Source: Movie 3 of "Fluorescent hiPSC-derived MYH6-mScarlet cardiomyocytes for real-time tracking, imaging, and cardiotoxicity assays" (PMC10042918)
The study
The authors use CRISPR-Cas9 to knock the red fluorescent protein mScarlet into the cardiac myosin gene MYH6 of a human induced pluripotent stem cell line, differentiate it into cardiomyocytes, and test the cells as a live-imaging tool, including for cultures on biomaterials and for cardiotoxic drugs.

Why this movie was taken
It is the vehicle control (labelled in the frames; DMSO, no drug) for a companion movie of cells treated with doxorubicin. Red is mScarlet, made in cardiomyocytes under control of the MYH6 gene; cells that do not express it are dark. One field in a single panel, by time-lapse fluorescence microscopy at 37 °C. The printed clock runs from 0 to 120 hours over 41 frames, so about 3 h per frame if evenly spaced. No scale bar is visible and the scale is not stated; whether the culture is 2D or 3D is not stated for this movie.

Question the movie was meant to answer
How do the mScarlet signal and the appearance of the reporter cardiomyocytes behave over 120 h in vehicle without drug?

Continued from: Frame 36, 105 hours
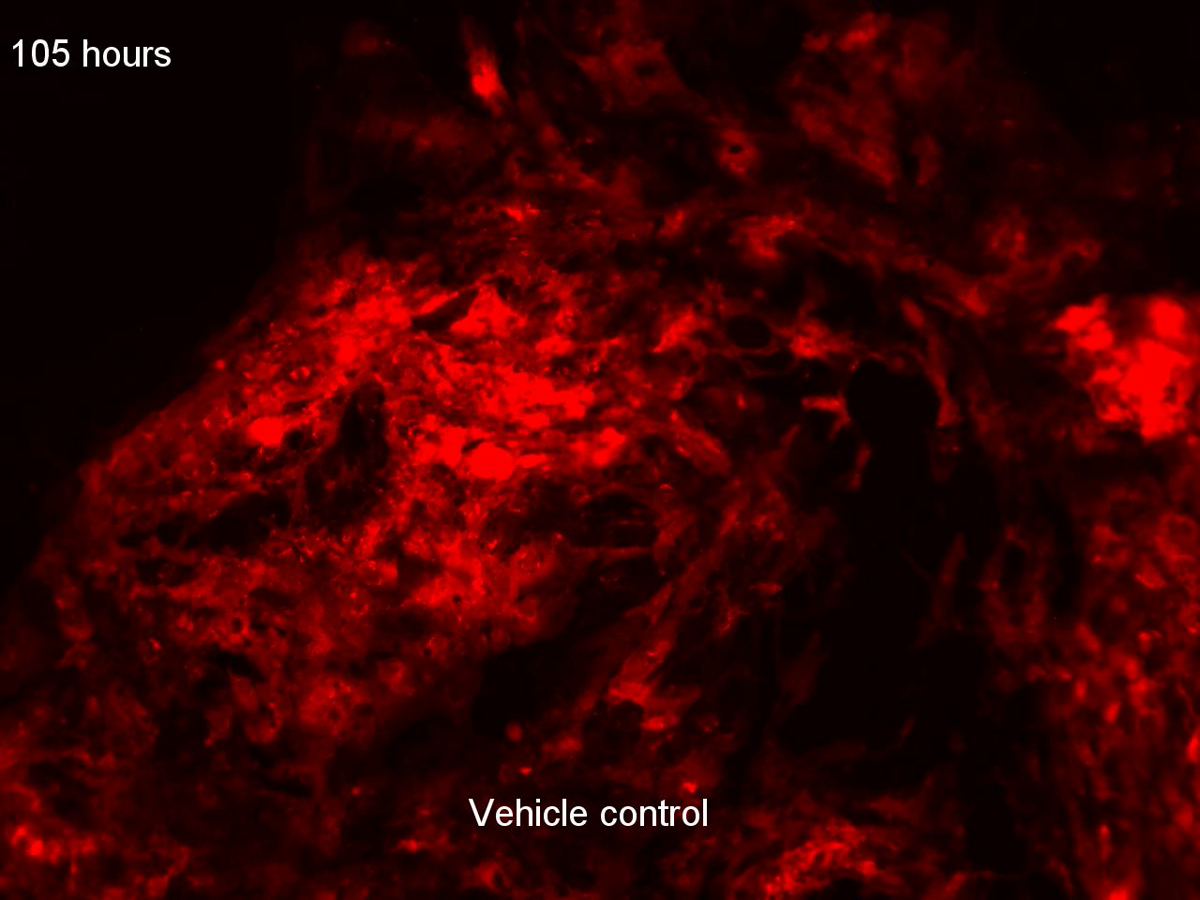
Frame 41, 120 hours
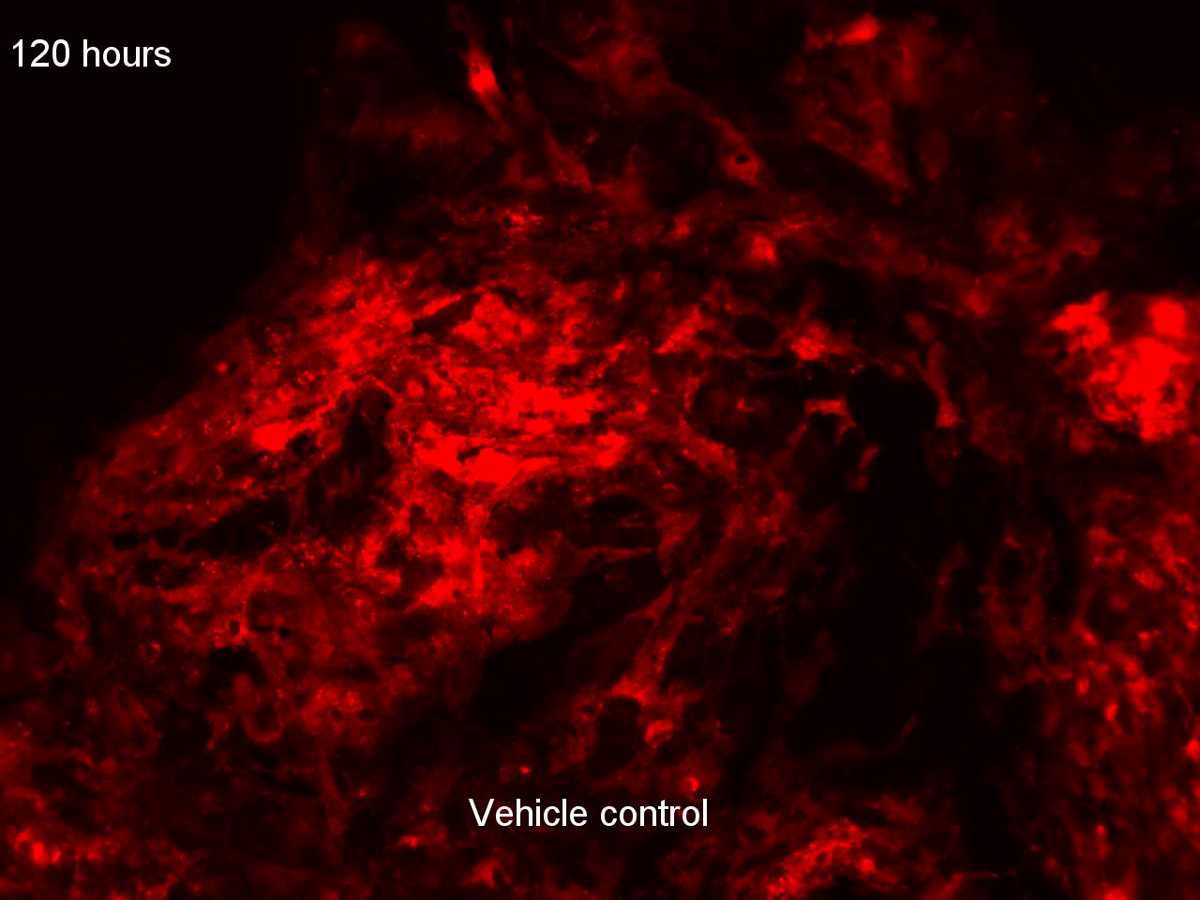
The cardiomyocytes end the run still remodelling, with tension probably gathering cells into fewer, thicker bridges. The unhealed gap in the lower mound widens by about a third, and a round space opens further in the band below. The space beneath the core enlarges only slightly, still crossed by fine strands, while the sheet beside it thins. By 114-120 h a narrow, mScarlet-rich column joins the core to the lower mound more distinctly. Retraction explains these openings better than death because their rims stay lined by cells, although isolated losses remain possible.

At the far edge of the tissue above the mound, one cell body roughly doubles its bright area and becomes much brighter between 105 and 120 h, by thickening, added reporter or movement into focus. The bright cell nearer the mound is now a clear spindle with processes at both ends, so it has stretched and reattached rather than rounded up.

The large core cell, flank cell and neighbouring cluster persist to 120 h. Vehicle-treated cardiomyocytes therefore largely retain reporter and architecture despite local breaks. The whole field is about 10% brighter than at 3 h, mostly from areas that began dim. The core cell and parts of the cluster are saturated and could hide modest mScarlet changes. Contractile function remains untested here.

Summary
Human iPSC-derived cardiomyocytes transcribe MYH6, the alpha-myosin heavy chain gene, so accumulated mScarlet marks cardiac identity and cell persistence. Adhesions, junctions and actomyosin tension probably shape their network, perhaps with help from unlabelled cells; in other cultures, pre-epicardial cells draw iPSC-derived cardiomyocytes into dense aggregates linked as a network (PMC8370973).

At 0 h the cardiomyocytes already form a dense mound linked by strands to neighbouring clusters. Through about 45 h the mound compacts slightly: a bright flank cell moves inward, mainly from 15 to 42 h, while a large core cell stays put. By 60 h this movement has nearly stopped, the lower flank spreads outward again, and remodelling becomes local. A gap near the flank rounds up between 45 and 60 h, flattens from about 75 h and closes by 90 h. At the inner lower edge a cell patch recoils at 81-84 h, then spreads back and rejoins the sheet by about 102 h. A second break in the lower mound at 84-87 h stays open and widens by 120 h. Cells also extend into the wide cell-free space beside the mound, mostly after 60 h. The core and neighbouring cluster keep strong mScarlet to 120 h, while dimmer areas slowly brighten.

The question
In vehicle, the reporter cardiomyocytes keep their mScarlet and overall architecture for 120 h while remodelling locally. After one uniform 5% drop between 0 and 3 h, probably focus or illumination, mean signal rises by about 10%. Areas that began dim gain most, about a third in the lower mound, while the core changes little. The 0, 30, 60, 90 and 120 h frames show the same core, flank cell and neighbouring cluster, with no widespread fragmentation or loss. In the companion movie with 5 µM doxorubicin, the field loses about two-thirds of its signal, mostly between 24 and 60 h, as cells round up. The contrast is large, though each movie is a single field.

The movie answers the question clearly for persistence and appearance, but only partly for reporter level. Most of the core cell and parts of the cluster are saturated, and focus and thickness may vary, so the slow rise could be more reporter per cell, thicker tissue or cell spreading. It does not test beating or viability directly.

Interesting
First, one recoiled patch spread back and rejoined (81-102 h), while a second break never closed. This could mean that cardiomyocytes can survive adhesion failure, and that repair depends on local anchorage or neighbours. I am fairly confident of the shape changes, less so of their cause; cells can also recover after apoptotic signalling has begun (PMC5655817), so respreading does not exclude injury. Imaging every few minutes with labels for actin, focal adhesions, N-cadherin and caspase activity would test this, as would low-dose blebbistatin.

Second, the mound's upper flank drew in while its lower flank moved in until about 39 h and then spread outward by about one cell width to 90 h, and one gap closed while others grew. Tension and anchorage may differ locally, or unlabelled cells may drive some edges. I am confident of the movements and unsure of the mechanism. Laser cuts at gap rims, traction-force maps and a stromal-cell label could separate these.

Third, dim regions gained mScarlet while the brightest did not visibly gain, perhaps because less mature cells were still accumulating reporter, or simply because tissue thickened and the brightest cells were saturated. My confidence in an expression difference is low. Unsaturated confocal stacks, followed by MYH6 and MYH7 RNA in situ hybridisation in the same cells, would distinguish these.

